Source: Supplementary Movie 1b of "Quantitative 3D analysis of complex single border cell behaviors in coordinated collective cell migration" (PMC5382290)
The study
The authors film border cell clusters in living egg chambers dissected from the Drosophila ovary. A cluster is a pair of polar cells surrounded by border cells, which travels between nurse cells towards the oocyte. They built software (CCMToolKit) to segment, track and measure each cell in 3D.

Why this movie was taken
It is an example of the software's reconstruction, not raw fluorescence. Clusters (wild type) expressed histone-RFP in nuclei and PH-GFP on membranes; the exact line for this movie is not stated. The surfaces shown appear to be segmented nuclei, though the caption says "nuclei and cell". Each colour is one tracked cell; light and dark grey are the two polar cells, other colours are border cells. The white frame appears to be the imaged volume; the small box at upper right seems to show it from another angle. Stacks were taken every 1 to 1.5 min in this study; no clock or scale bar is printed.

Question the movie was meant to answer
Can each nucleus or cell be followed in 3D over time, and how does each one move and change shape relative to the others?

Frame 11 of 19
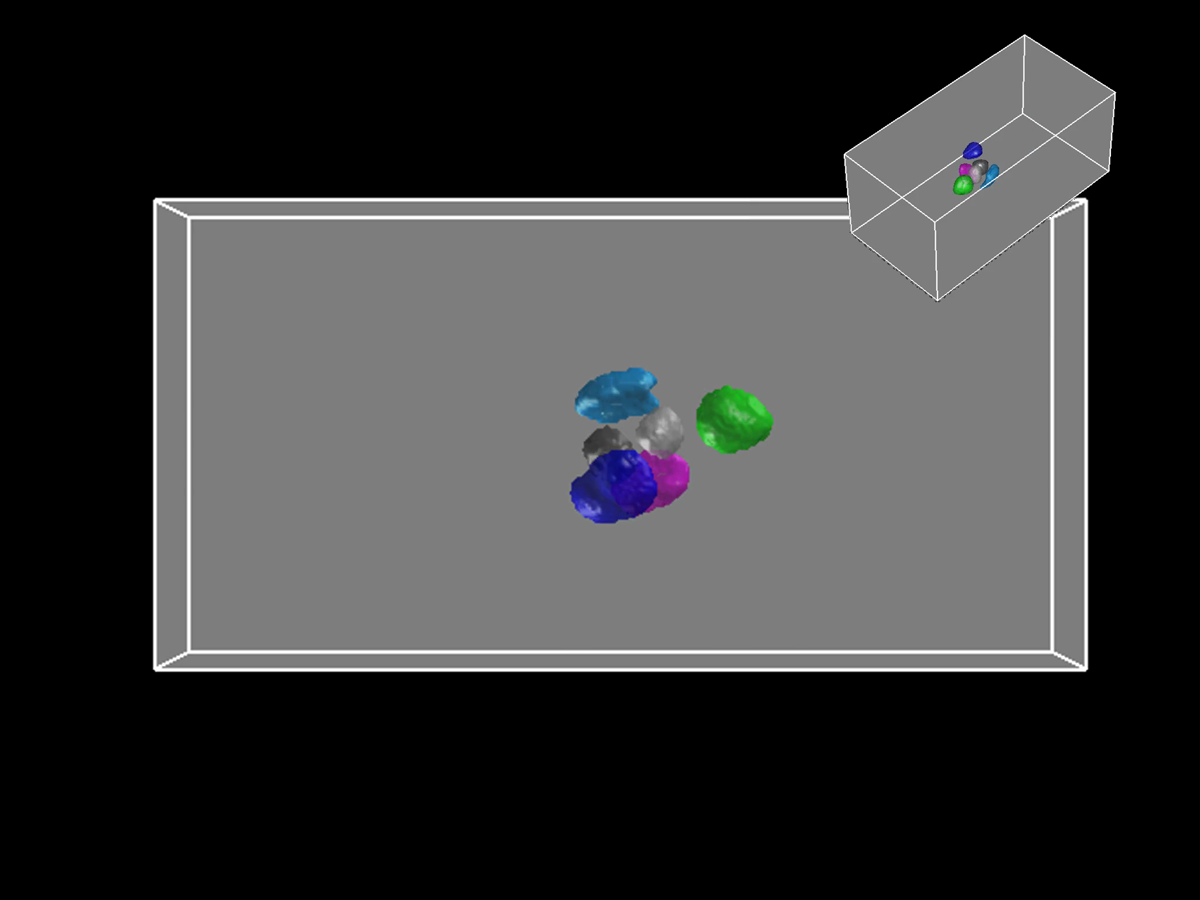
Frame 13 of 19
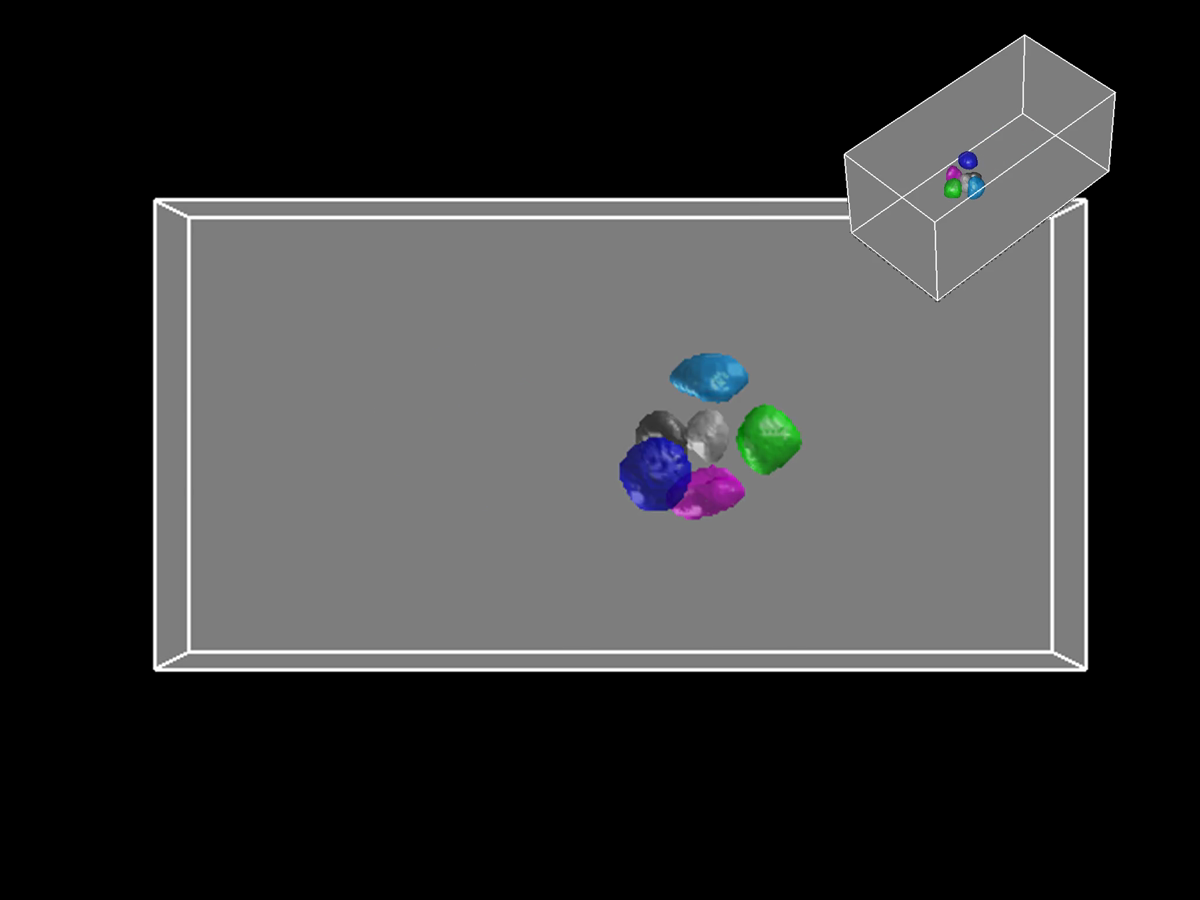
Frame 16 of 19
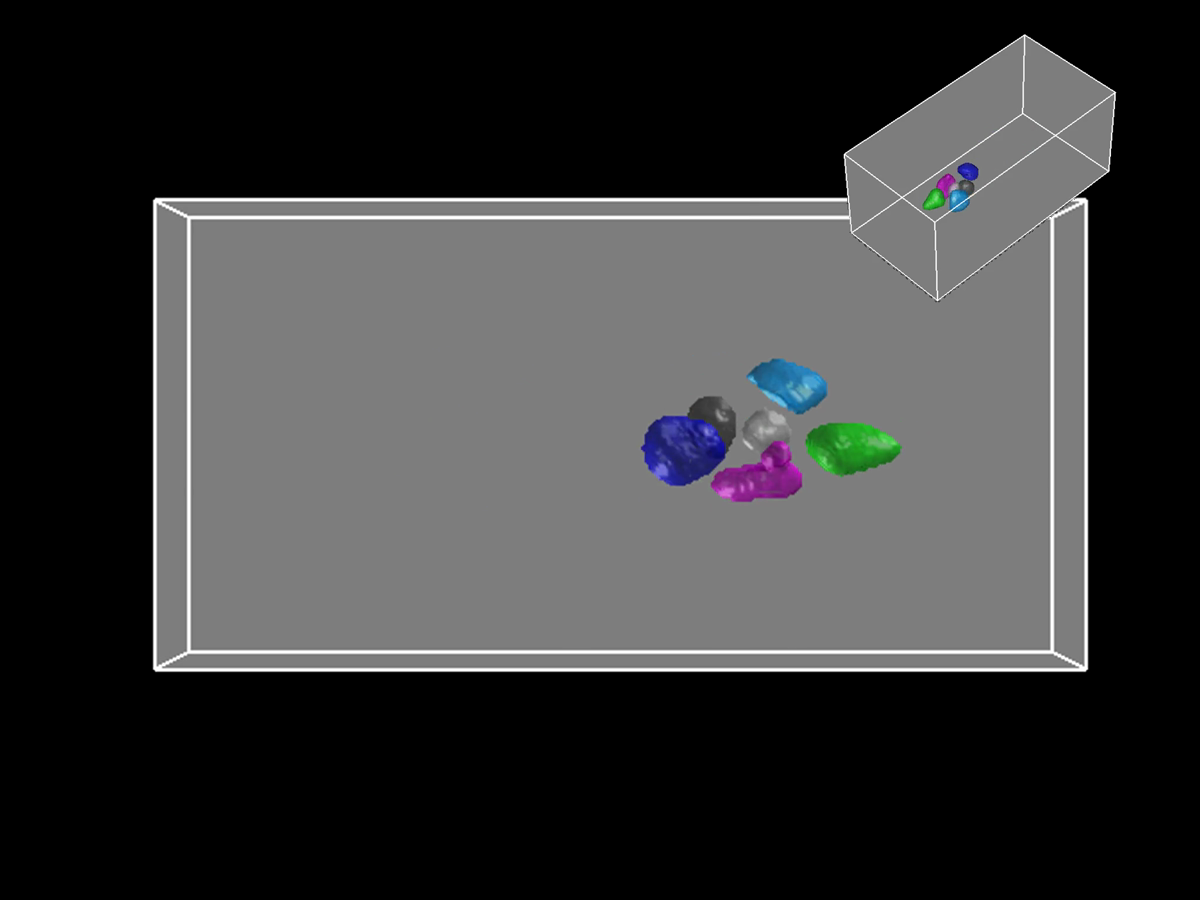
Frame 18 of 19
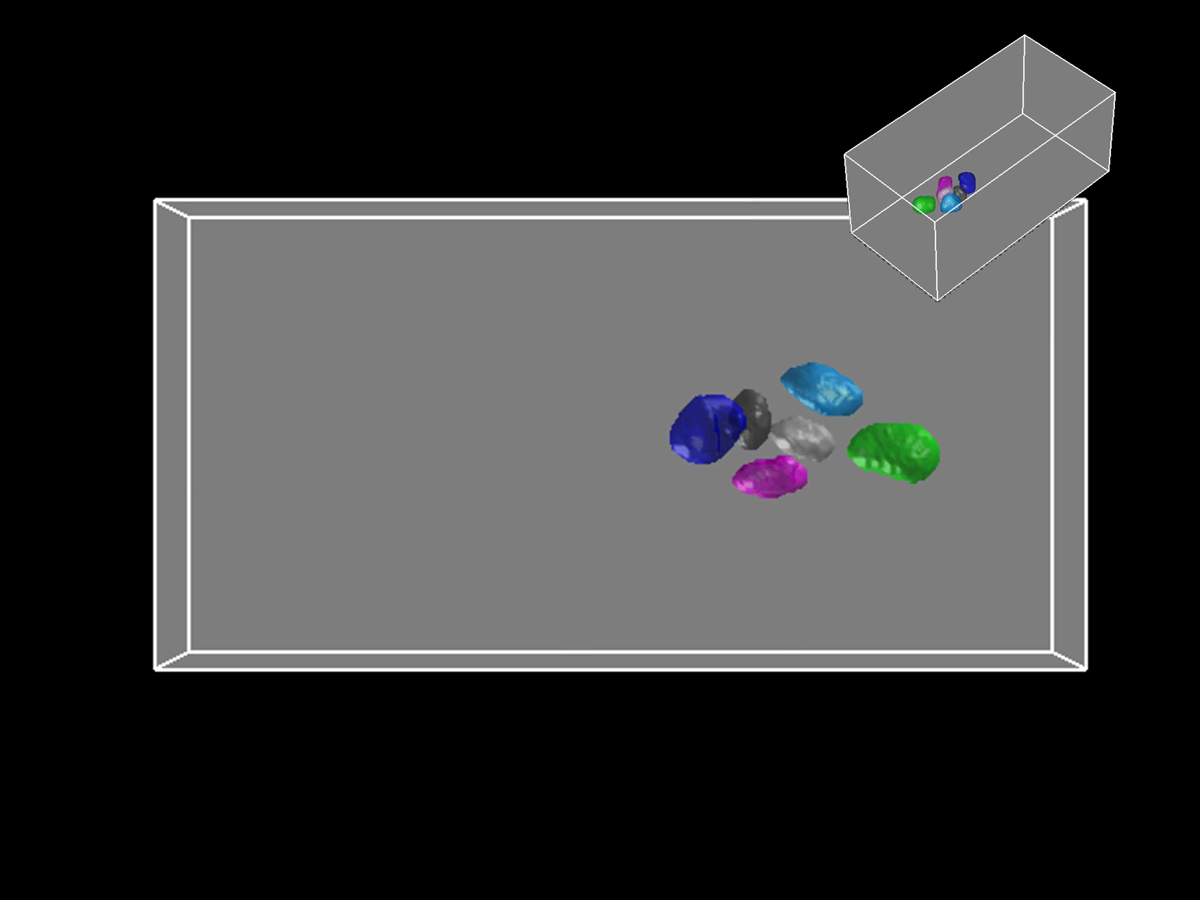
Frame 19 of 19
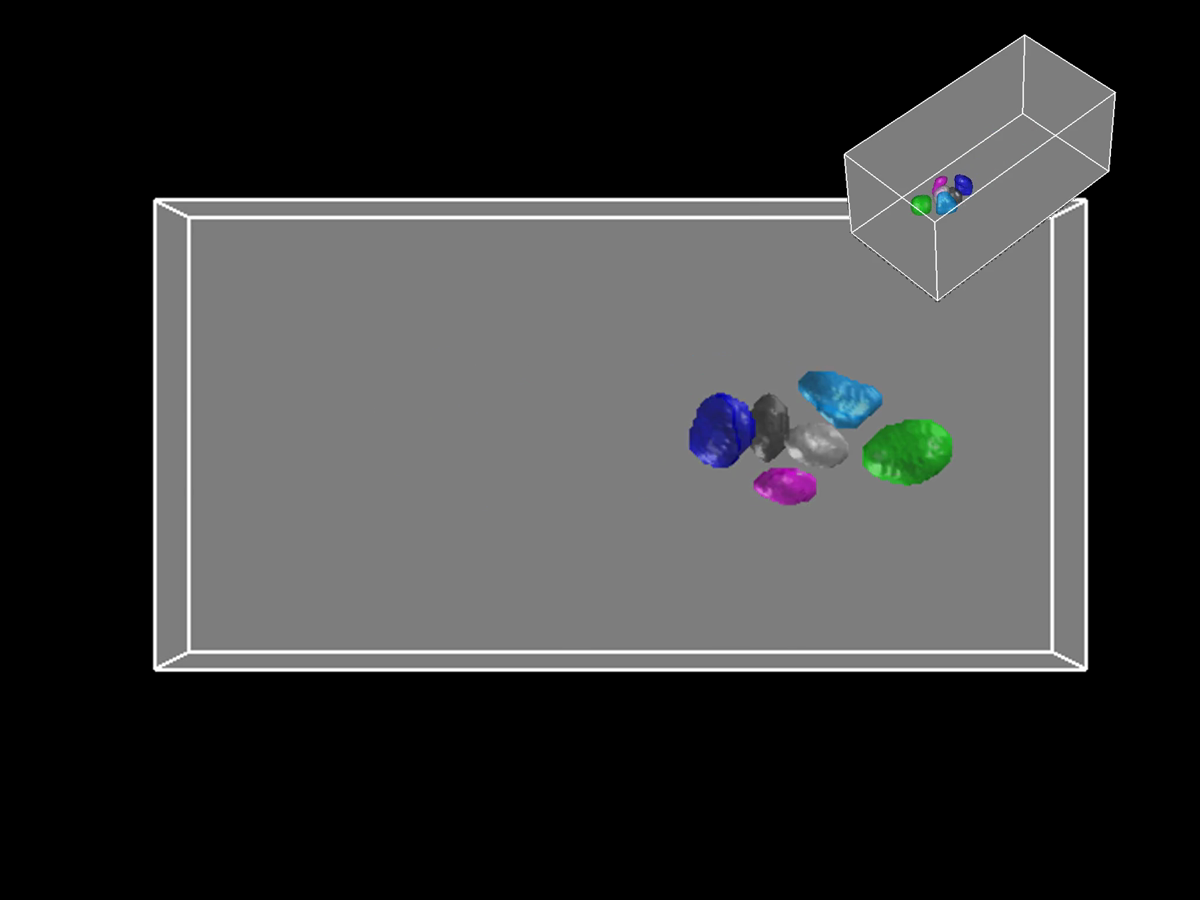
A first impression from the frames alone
A one-interval accordion stretch, graded from rear to front, followed by a nearly uniform forward step. Between frames 14 and 15 the rear nucleus goes backward, the rear polar nucleus and one flanker hardly move, the front polar nucleus and other flanker go modestly forward, and the leader goes furthest. Displacement rises roughly with position along the path, so the cluster lengthens by about 40% while its centre barely advances. In the next interval all six move forward by broadly similar amounts and the stretch is kept. This looks like extension of a connected body, then translation, and not like a leader simply running ahead. Inference: the leader gains traction while the rear cell still holds or relaxes backward, and then the rear adhesion releases. The notes mention the rear slip but not the graded strain.

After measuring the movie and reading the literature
Migrating cell group lengthens in one sudden step
In one of 18 intervals of one reconstructed film, the nuclei of a migrating fly-ovary cell group spread apart front to back, but the cell outlines lengthened less: the front pushed out, the rear edge paused, and only the rear cell's nucleus moved back.

Not tested first: recurrence in another cluster could not be measured (a check gave no output), and no raw membrane, myosin or adhesion signal was available. Everything below concerns one event, 1 of 18 intervals in 1 cluster.

Border cells travel between nurse cells as a cluster, usually with one leader extending forward. The first reader saw, in nuclear surfaces only, a sudden stretch between frames 14 and 15 followed by a common forward step.

The nuclear observation is real. The rear nucleus moves back 21 px (about 2.3 um), inner nuclei move -1 to +16 px, and the leader moves +31 px. Displacement rises with position (slope 0.40, r2 0.86); the other 17 slopes lie between -0.15 and +0.11. Leader-to-rear distance goes from 118 to 170 px. Next, all six nuclei advance 32 to 52 px with no gradient. The inset view agrees on the rear and leader nuclei. The stretch persists to frame 19, so one bad frame is unlikely, but it only restores the length of frames 1-2. The inner four nuclei alone are not exceptional: two other intervals show similar slopes. The distinctive gradient therefore rests mainly on the two ends.

Cell outlines change the interpretation. Movie 1a shows the same cluster with cells and nurse cells (identity inferred from matching frame count, colours and positions). The rear cell's edge changes by -5 px, within background shifts of 1 to 6 px. What moves back is the nucleus inside the cell: its gap to the rear edge falls from 72 to 56 px, having begun to fall one interval earlier. The leader tip advances 44 px and outline length grows 15% (8-18% by other measures). The silhouette centre advances a normal 22 px. Then the rear catches up by 32 px while the tip gains 14.

The best reading is front extension with a stalled rear, then rear catch-up, plus nuclear relocation that exaggerates the strain. A similar outline sequence occurs at frames 10-12, with almost no nuclear movement in its first interval. Nuclear spreading thus accompanied 1 of 2 such steps, which speaks against a general accordion mechanism. Rear corner spikes vanish before the rear advances, which fits poorly with later release. Partial rotation of the rear cell probably contributes. Traction, tension and release are untested.

The nearest paper opened, the source, reports leader protrusion in running, uneven speed bursts and nuclei lagging their cells; I found no account of this event or of graded strain. Leader protrusion with rear contractility is known from an unopened abstract. This is a modest new case of known behaviour.

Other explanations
1. Whole-body elastic stretch with backward slip of the rear cell, then adhesion release. For: gradient across six nuclei. Against: rear cell edge does not measurably move back, silhouette centre advances normally, and the inner-four gradient is not unusual. 15%.
2. Segmentation or registration error at frame 15. For: lobes and shape changes in nuclei; the paper gives about 30% false positives. Against: the stretch persists to frame 19; both rendered views agree, although they share one segmentation; background shift is at most 6 px at this interval and cannot create relative strain. 10%.
3. Partial rotation: the rear nucleus travels round the cluster and returns. For: blue is near the viewer and low in mid-movie, then goes up and back, and nuclear length shortens and recovers with it. Against: does not explain the tip advance. 20% as main cause of the nuclear spread; likely contributor.
4. Uneven time points. 10->11 is nearly still and 15->16 is the largest step; no clock is printed. Could change step size, not the gradient at 14->15. Cannot be excluded.

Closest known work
Nearest paper opened: PMC5382290, the source paper. Same: running driven by leader protrusion, nucleus-cell lag, individual speed bursts. Different, left as new: one interval in one cluster in which nuclei spread front to back while the rear edge stalls.
PMC6718686 (not opened; abstract opening): leader protrusion coordinated with contractility at the rear of border cell clusters; whether it measures cluster elongation was not checked.
PMC9556596 (not opened; abstract opening): mechanical coupling at supracellular cables; details not checked.
PMC6627020 (not opened; abstract opening): stepwise nuclear deformation and recoil in confined single tumour cells; different system.

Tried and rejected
First segmentation of the grey nuclei picked up background; repaired for a check. Phase correlation failed on an argument; replaced by cross-correlation. Inset triangulation of the light polar nucleus failed in nearly all frames. Recurrence script for movies 3 and 7, with the main movie as positive control, returned no output; no claim is made from it. Blue cell area by hue varies with overlap and was not used. Outline lengths before frame 9 were not used: the mask changes abruptly there. No paper other than the source was opened.

